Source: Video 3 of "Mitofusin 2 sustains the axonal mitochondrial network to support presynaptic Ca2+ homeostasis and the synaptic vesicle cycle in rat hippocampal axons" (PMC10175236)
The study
The authors grow primary rat hippocampal neurons in microfluidic devices, whose 450 µm microchannels separate axons from cell bodies and dendrites. They use fluorescent dyes and sensors to study mitochondrial movement, fusion and redox state in unstressed axons, and the role of the fusion protein mitofusin 2 in axons and synapses.

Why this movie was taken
It is an example from the data for Figure 3A, with neurons not treated with knockdown virus (13-16 days in vitro). MitoTracker Green was applied to the soma chamber and MitoTracker Red to the axon chamber, so the dye marks the side where a mitochondrion was labelled. The view is the axon chamber, near the microchannels according to the figure legend, 2 hours after labelling. Single panel, background-subtracted; green is presumably MitoTracker Green and magenta MitoTracker Red (colours not stated for the movie), with overlap looking white. Widefield, one frame every 5 s, printed clock 00:00 to 05:00 (min:s). Scale bar 5 µm according to the caption.

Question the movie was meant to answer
How do mitochondria labelled on the soma side and on the axon side behave in the axon chamber, and do they interact?

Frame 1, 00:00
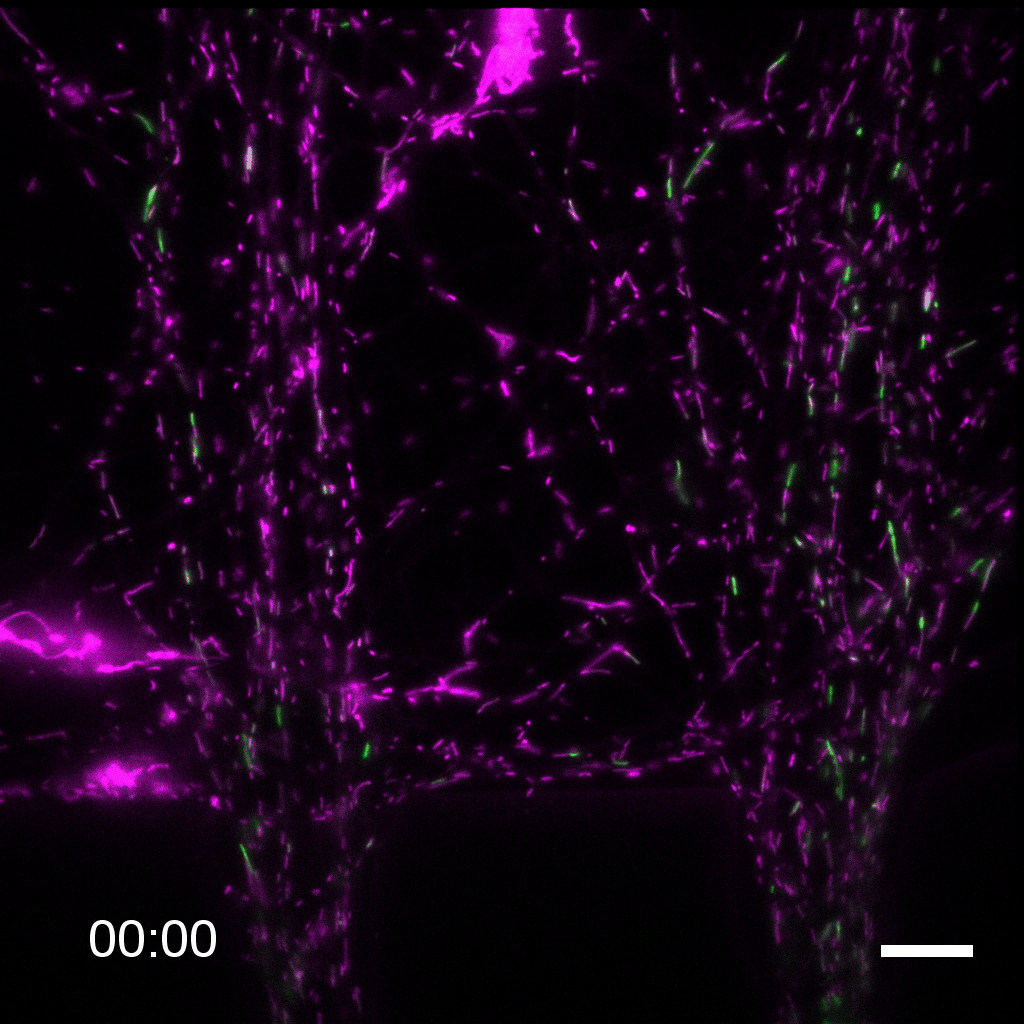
Axons from rat hippocampal neurons leave two microchannels and fan out as bundles into the axon chamber, with thinner branches crossing between them. Their cell bodies lie at the far end of the channels. Known axonal transport uses kinesin to carry mitochondria outward along microtubules and dynein to bring them back, while most mitochondria sit docked, supplying ATP and buffering calcium locally. Mitofusins join outer membranes and OPA1 joins inner membranes, letting mitochondria share contents.

The two dyes ask whether mitochondria arriving from the soma side mix with those already in the axon. Two hours after labelling, the axons hold mostly short, separate mitochondria carrying MitoTracker Red, the resident pool. A minority carry MitoTracker Green, often as longer rods aligned with the bundles and already well beyond the channel mouths. They were probably transported there: at typical speeds, near 0.5 µm/s in hippocampal axons [PMC4865487], 450 µm takes about 15 minutes.

Some mitochondria show both dyes, as expected after fusion, but dye transfer or overlapping axons in widefield could look the same. The large, intensely MitoTracker Red-labelled bodies with branched mitochondria are probably glia or other non-neuronal cells. One frame cannot separate docked from moving mitochondria. Distances here use the captioned 5 µm bar, which makes mitochondria only about 0.2 µm wide, too fine for widefield; true distances and speeds are probably about twice those given.

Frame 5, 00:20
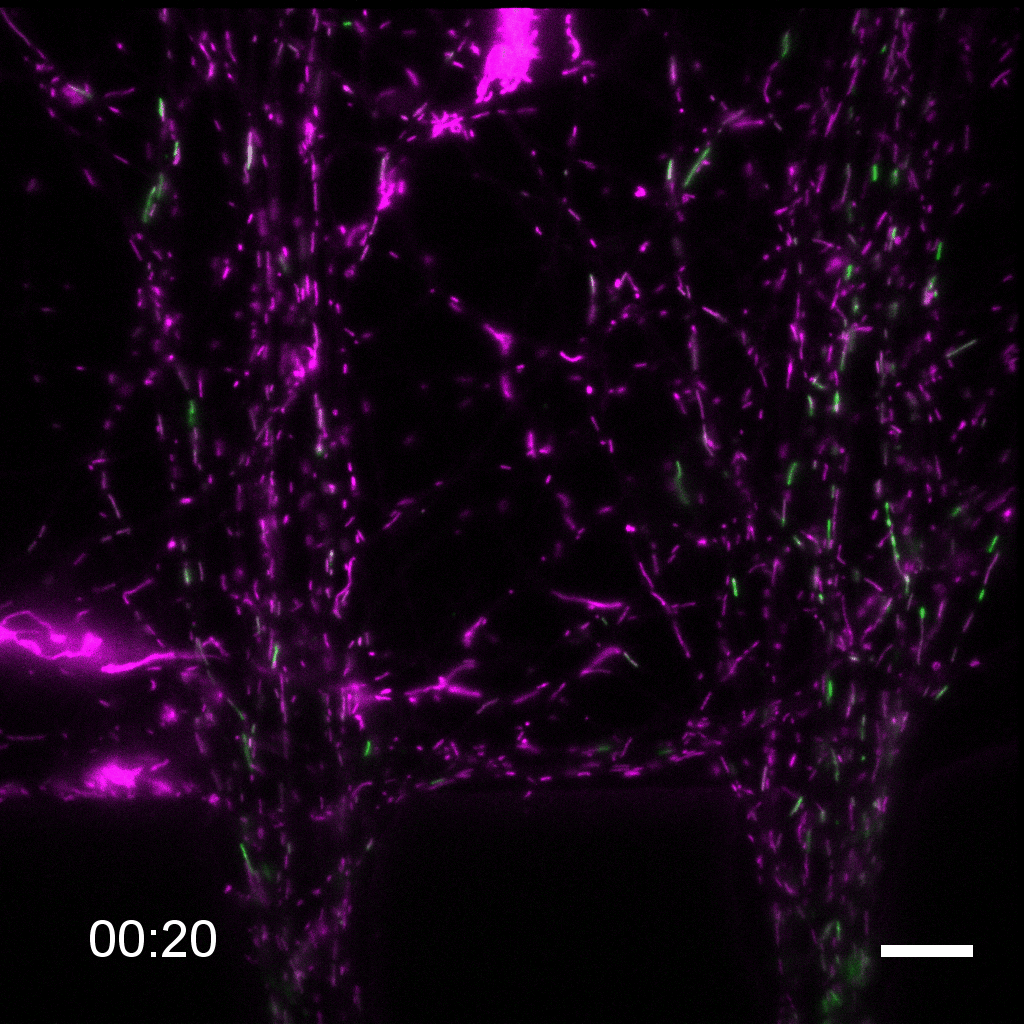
The axons keep most of their mitochondria docked while moving a few, as motor-driven traffic along microtubules would. Most MitoTracker Red mitochondria hold position over these 20 s, and so do several MitoTracker Green rods, so soma-labelled mitochondria can also settle here. In the right bundle, other soma-labelled mitochondria already run outward: one MitoTracker Green mitochondrion covers nearly 9 µm in 20 s, near 0.43 µm/s, probably on kinesin.

One mitochondrion on a thin branch between the bundles advances steadily about 4.3 µm toward the microchannels, near 0.21 µm/s. This is probably dynein-driven return, if the axon comes from those channels. It carries both dyes the whole way, which argues against two axons overlapping by chance, although fusion and dye transfer both remain possible.

In the left bundle, a small mitochondrion rich in MitoTracker Green, with some MitoTracker Red, creeps about 2 µm outward, near 0.1 µm/s, to the end of a longer, MitoTracker Red-bearing one. Kinesin probably carries it. The two now look adjacent, but widefield cannot show that they share an axon, and no dye mixing is evident, so this is an encounter at most.

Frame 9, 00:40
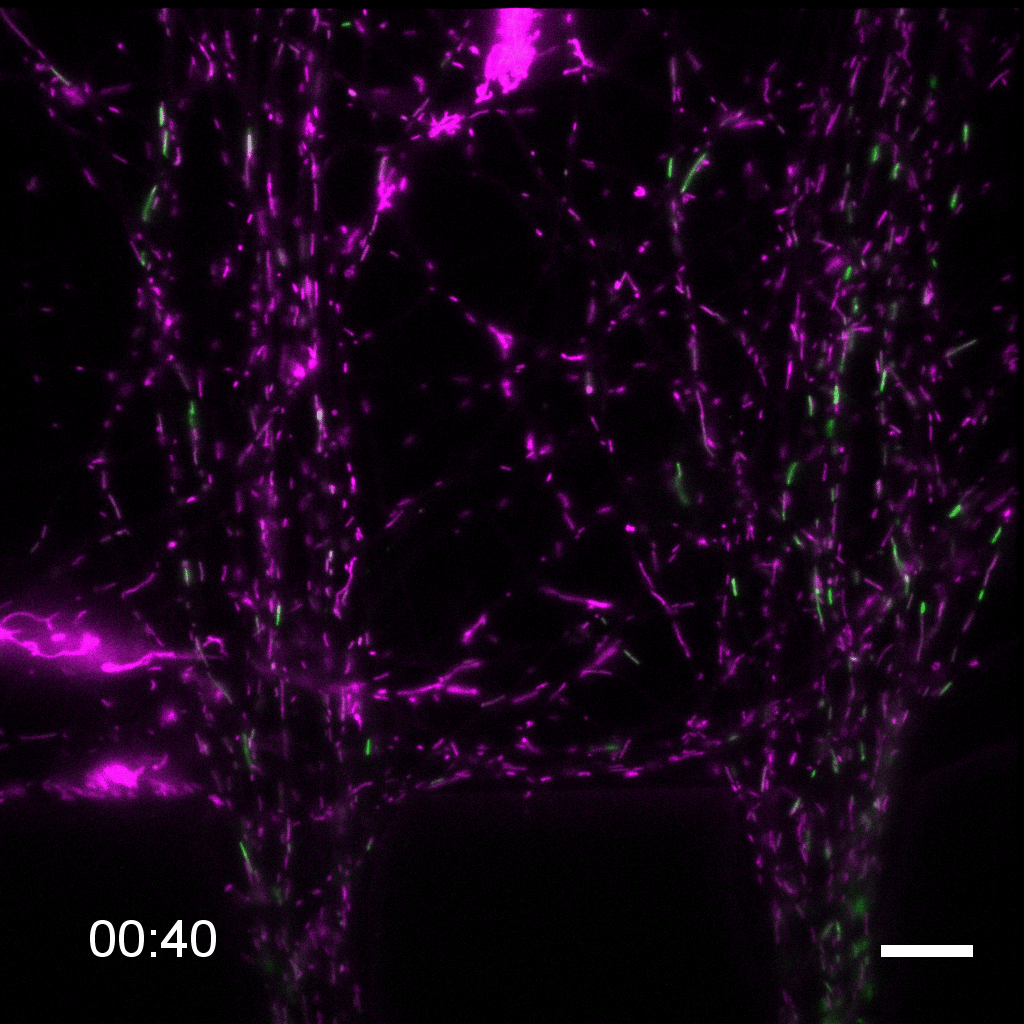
The axons show that mitochondria moving along them can approach neighbours, overlap with them and separate again, while most stay docked.

On the thin branch between the bundles, the two-dye carrier pauses for about 10 s beside a MitoTracker Red mitochondrion. The part richer in MitoTracker Green then moves about 3 µm toward the microchannels within 5 s, near 0.6 µm/s. This pause and run fits motor-driven transport, probably by dynein. It stops at a second resident and leaves the first behind. Passing, a brief contact or fission could all explain this, so the argument for one mitochondrion carrying both dyes is weaker, although the departing part still seems to hold some of each.

A soma-labelled mitochondrion also heads back. Beside the left bundle, one MitoTracker Green mitochondrion runs nearly 9 µm toward the channels between 00:15 and 00:40, near 0.35 µm/s, while carriers in the right bundle keep running outward. Dynein could be returning it, or its axon could loop here.

In the left bundle, the small MitoTracker Green-rich mitochondrion keeps creeping outward at about 0.1 µm/s and now lies over the longer partner it met. Their signals coincide, but MitoTracker Green has not spread along the partner, so fusion is not shown.

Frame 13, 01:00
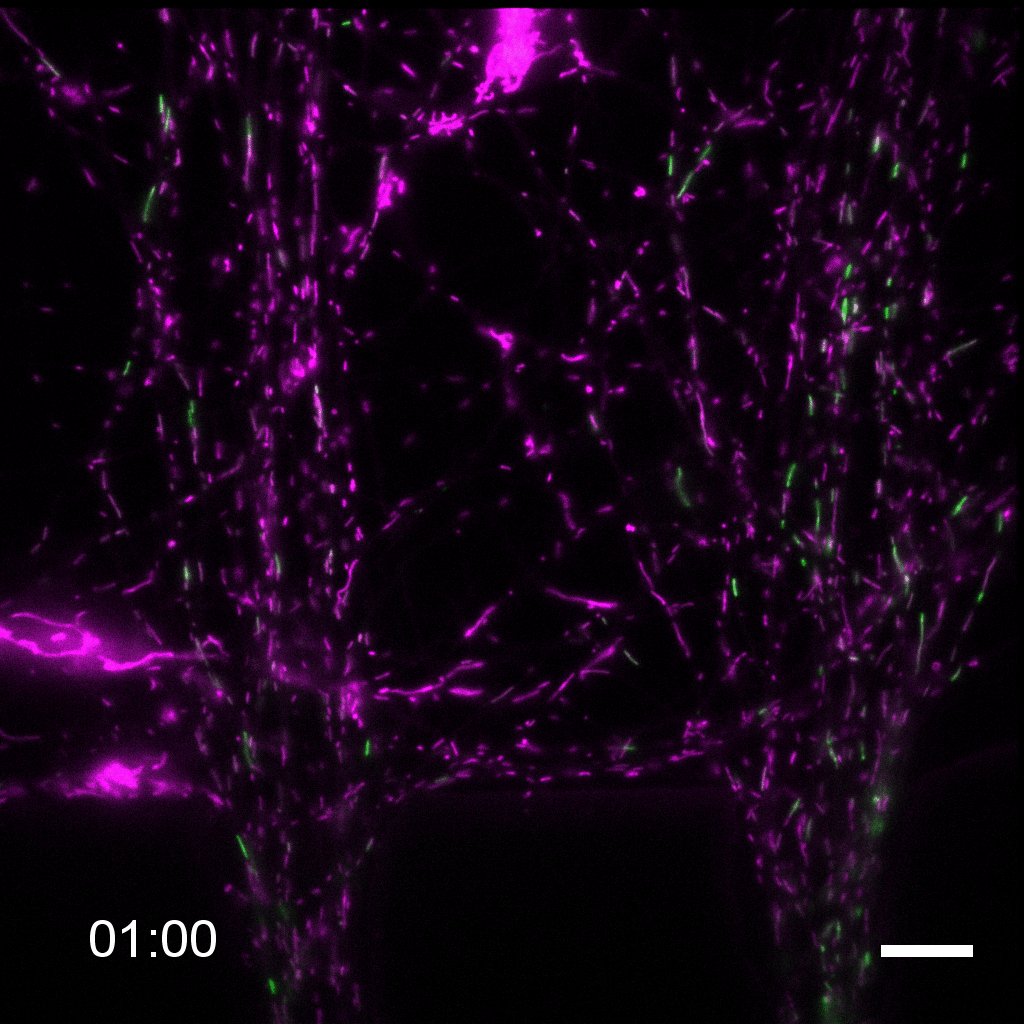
The axons of the right bundle keep carrying soma-labelled mitochondria outward. One MitoTracker Green mitochondrion advances about 4.7 µm in 20 s, near 0.23 µm/s, probably by kinesin. It runs through clustered MitoTracker Red residents without visibly taking up their dye, though widefield cannot show whether they share its axon. Two neighbouring carriers, already distinct from about 00:30, also move outward side by side, so they are separate cargoes and not a fission caught here. Traffic also runs back: beside the left bundle, the same small MitoTracker Green mitochondrion moves about 6 µm farther toward the channels.

In the left bundle, the small MitoTracker Green-rich carrier has travelled along or over its longer partner and now reaches the far end, leaving no obvious MitoTracker Green behind.

On the thin branch, the two-dye carrier slips past the second resident within about 10 s, then stalls nearly 2 µm closer to the channels. That resident stays put with no obvious MitoTracker Green, so passing or brief contact explains this meeting better than lasting fusion. Most mitochondria remain docked, and no dye is clearly seen spreading from one into another.

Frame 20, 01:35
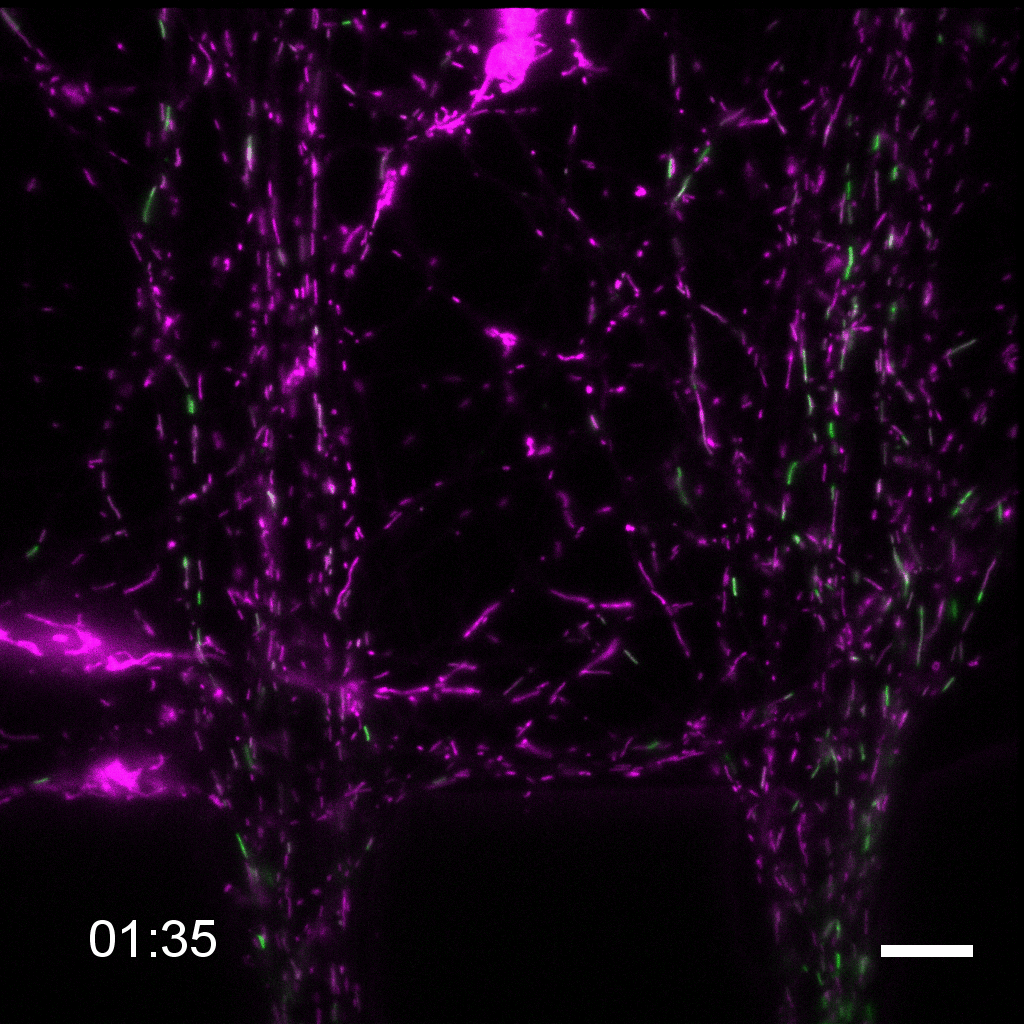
The axons of the right bundle are carrying several soma-labelled mitochondria outward at once, and some pass over mitochondria in their path. The two side-by-side carriers now move separately along different lines. The leader, a long rod, advances about 8 µm in 35 s, averaging near 0.23 µm/s. It meets a docked mitochondrion already carrying both dyes, overlaps it for about 10 s, then emerges beyond it while the resident stays. This could be passing or brief fusion; neither shows clear lasting dye exchange.

Farther out, the carrier that had run through the cluster draws up to a MitoTracker Green mitochondrion docked there since 00:00, then one departs outward while the other lingers. Sharing one dye, they cannot show whether contents mixed or which one left.

In the left bundle, the small two-dye carrier clears its longer partner by about 01:10 with the same balance of the two dyes it had before contact, then settles about 3 µm farther out by 01:35. A meeting of roughly 50 s therefore left no detectable lasting exchange.

Beside the left bundle, the small MitoTracker Green mitochondrion travels another 11 µm, near 0.33 µm/s, but veers along a side branch, so its return toward the soma is less certain. The two-dye carrier on the thin branch stays stalled.

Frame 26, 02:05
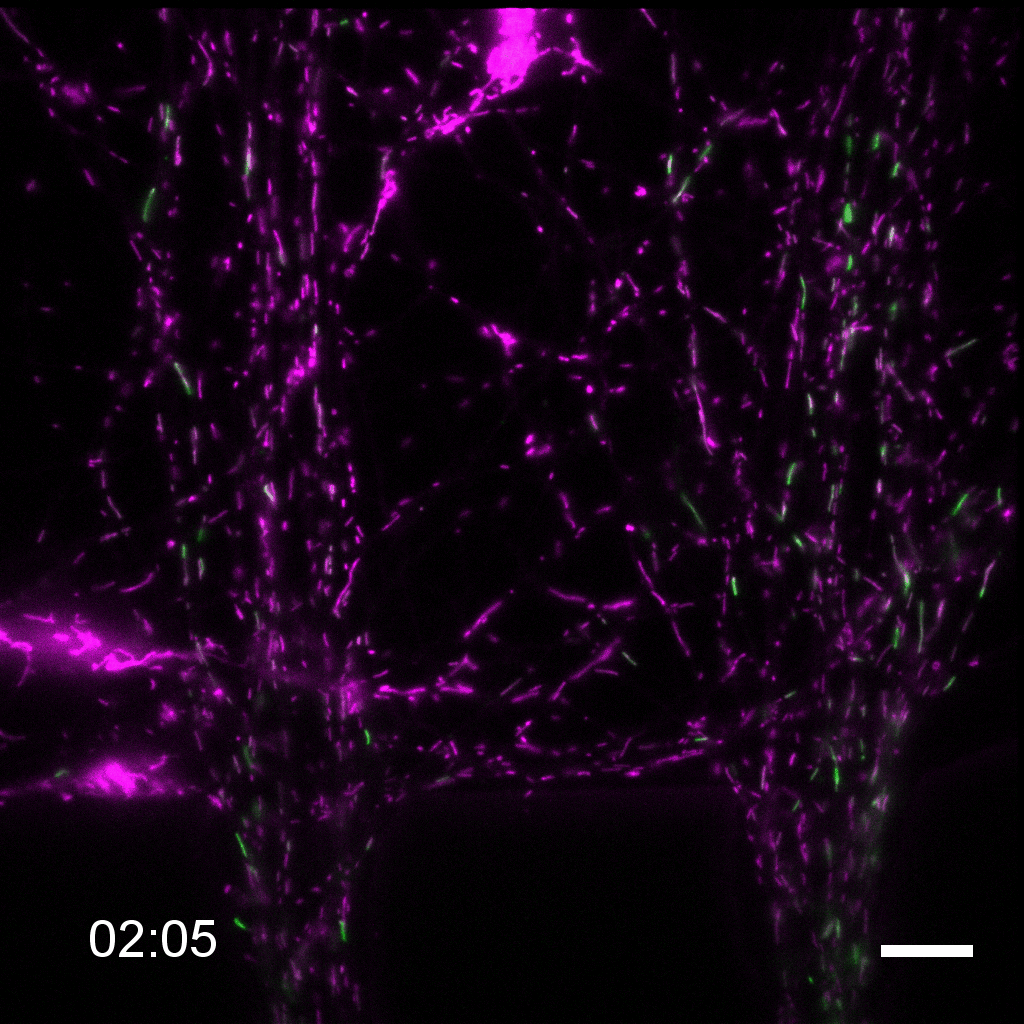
The right-bundle axons keep sending soma-labelled mitochondria outward in runs and pauses. The leading rod, now past its two-dye resident, pauses for about 15 s, then from 01:50 runs nearly 4 µm outward in 15 s beside another resident. A paused soma-labelled mitochondrion can therefore restart, probably when kinesin re-engages or a brake releases.

In a neighbouring axon, the MitoTracker Green body that lingered after its same-dye meeting gains about 2.5 µm, mostly around 01:50-02:00, then stalls as a compact body, perhaps folded, turned or two mitochondria overlapping. The smaller MitoTracker Green follower covers about 9 µm in 30 s, near 0.3 µm/s, crosses a second docked two-dye resident within about 5-10 s and halts less than 3 µm behind that body. This resident too stays put, favouring passing, or at most brief contact, over lasting fusion.

Between the bundles, a MitoTracker Green rod slips about 1.5 µm toward the channels and stops. In the left bundle, a MitoTracker Green mitochondrion slides onto the end of a MitoTracker Red resident and forms one line with it; fusion or overlap would look alike. A second left-bundle carrier, arrived from below by 01:30, stays against another resident with both signals superimposed and bends round it.

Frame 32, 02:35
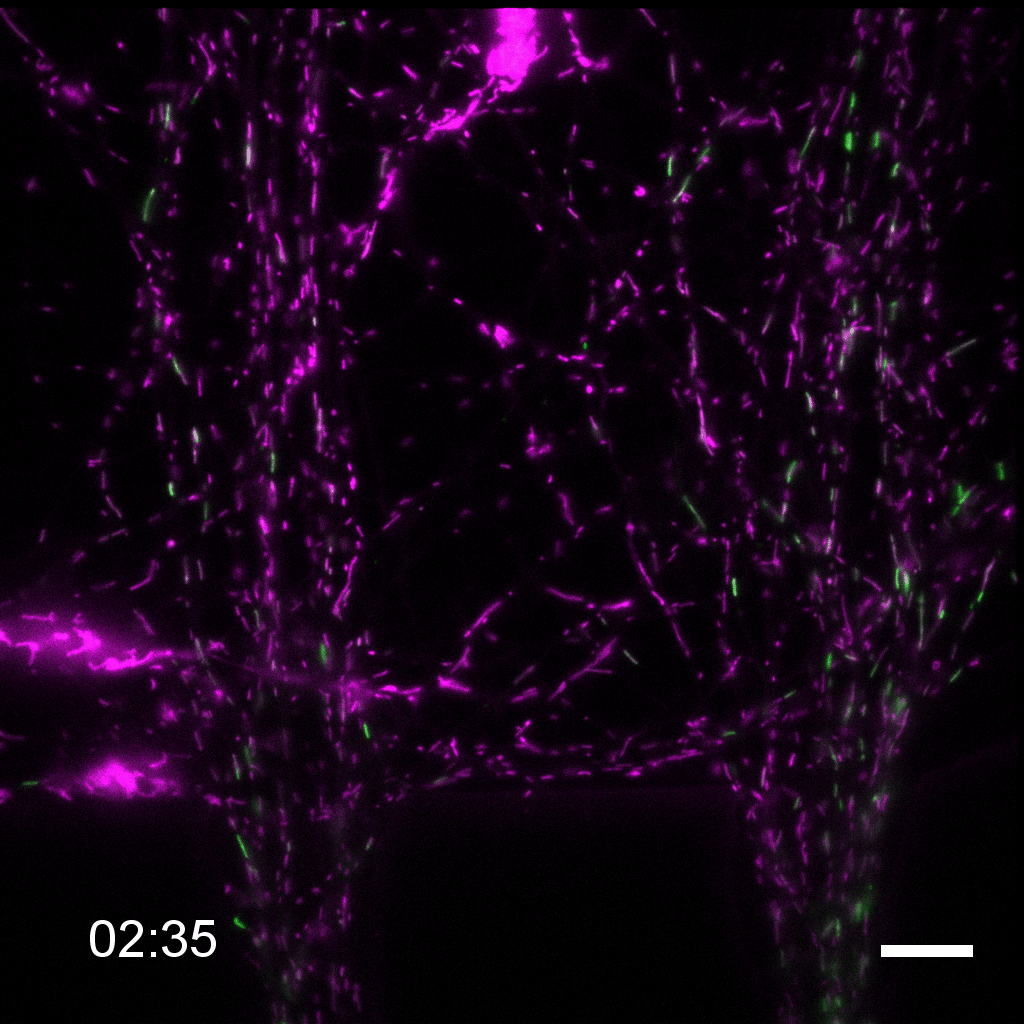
The right-bundle axons restart stalled soma-labelled mitochondria, as if motors alternate with anchoring. The smaller MitoTracker Green follower closes on the compact body, and by 02:10 the two form one elongated signal. This moves outward about 4 µm before two bodies appear near 02:30, ending about 2 µm apart. Convoy movement with overlap or brief fusion then fission would both fit; they share a dye, so content exchange and identity after separation stay unresolved. In the adjacent axon, the leading rod keeps running, about 8 µm in 30 s, threading past MitoTracker Red residents. It looks paler where they overlap, which does not establish dye uptake.

The left channel now delivers directly: a MitoTracker Green mitochondrion leaves its mouth near 02:20-02:25 and covers almost 15 µm in 30 s, near 0.5 µm/s. Supply from the soma side is therefore seen, not inferred. In the same bundle, the carrier bent round a resident departs outward at 02:30 after about a minute, again mostly MitoTracker Green, so that superposition was not lasting fusion. The other aligned pair persists.

Between the bundles, a tiny MitoTracker Green mitochondrion covers over 10 µm along a thin branch, away from the channels, near 0.35 µm/s. It leaves a docked two-dye mitochondrion in place, favouring passing or only brief contact.

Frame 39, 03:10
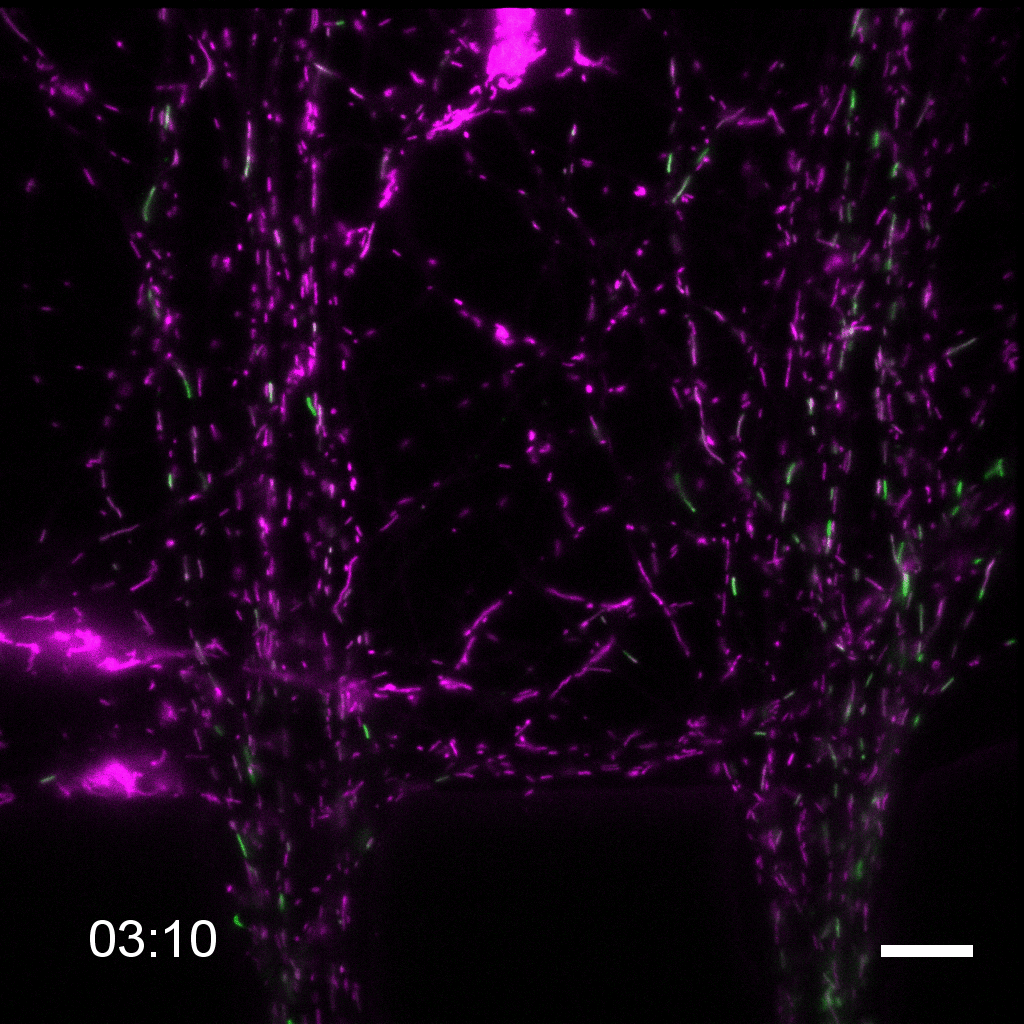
The axons keep sending soma-labelled mitochondria outward past a mostly docked population, and new carriers join the traffic. On the thin branch, the tiny MitoTracker Green mitochondrion runs nearly 12 µm farther, about 0.33 µm/s, probably by kinesin. By 03:10 it lies over a MitoTracker Red resident and carries both signals; overlap of a few seconds cannot tell fusion from passing. In the left bundle, probably a single MitoTracker Green mitochondrion covers about 13 µm, near 0.38 µm/s, and reaches the end of a resident.

In the right bundle, the trailing member of the convoy moves about 2 µm outward into its partner's former position. Only one distinct body remains there, so rejoining and the leader's departure are both possible.

A MitoTracker Red resident between the bundles draws out a thin extension toward the channels by 02:50 and keeps it. Motors may be pulling on one end while the rest stays anchored, or a second mitochondrion may be emerging from beneath it.

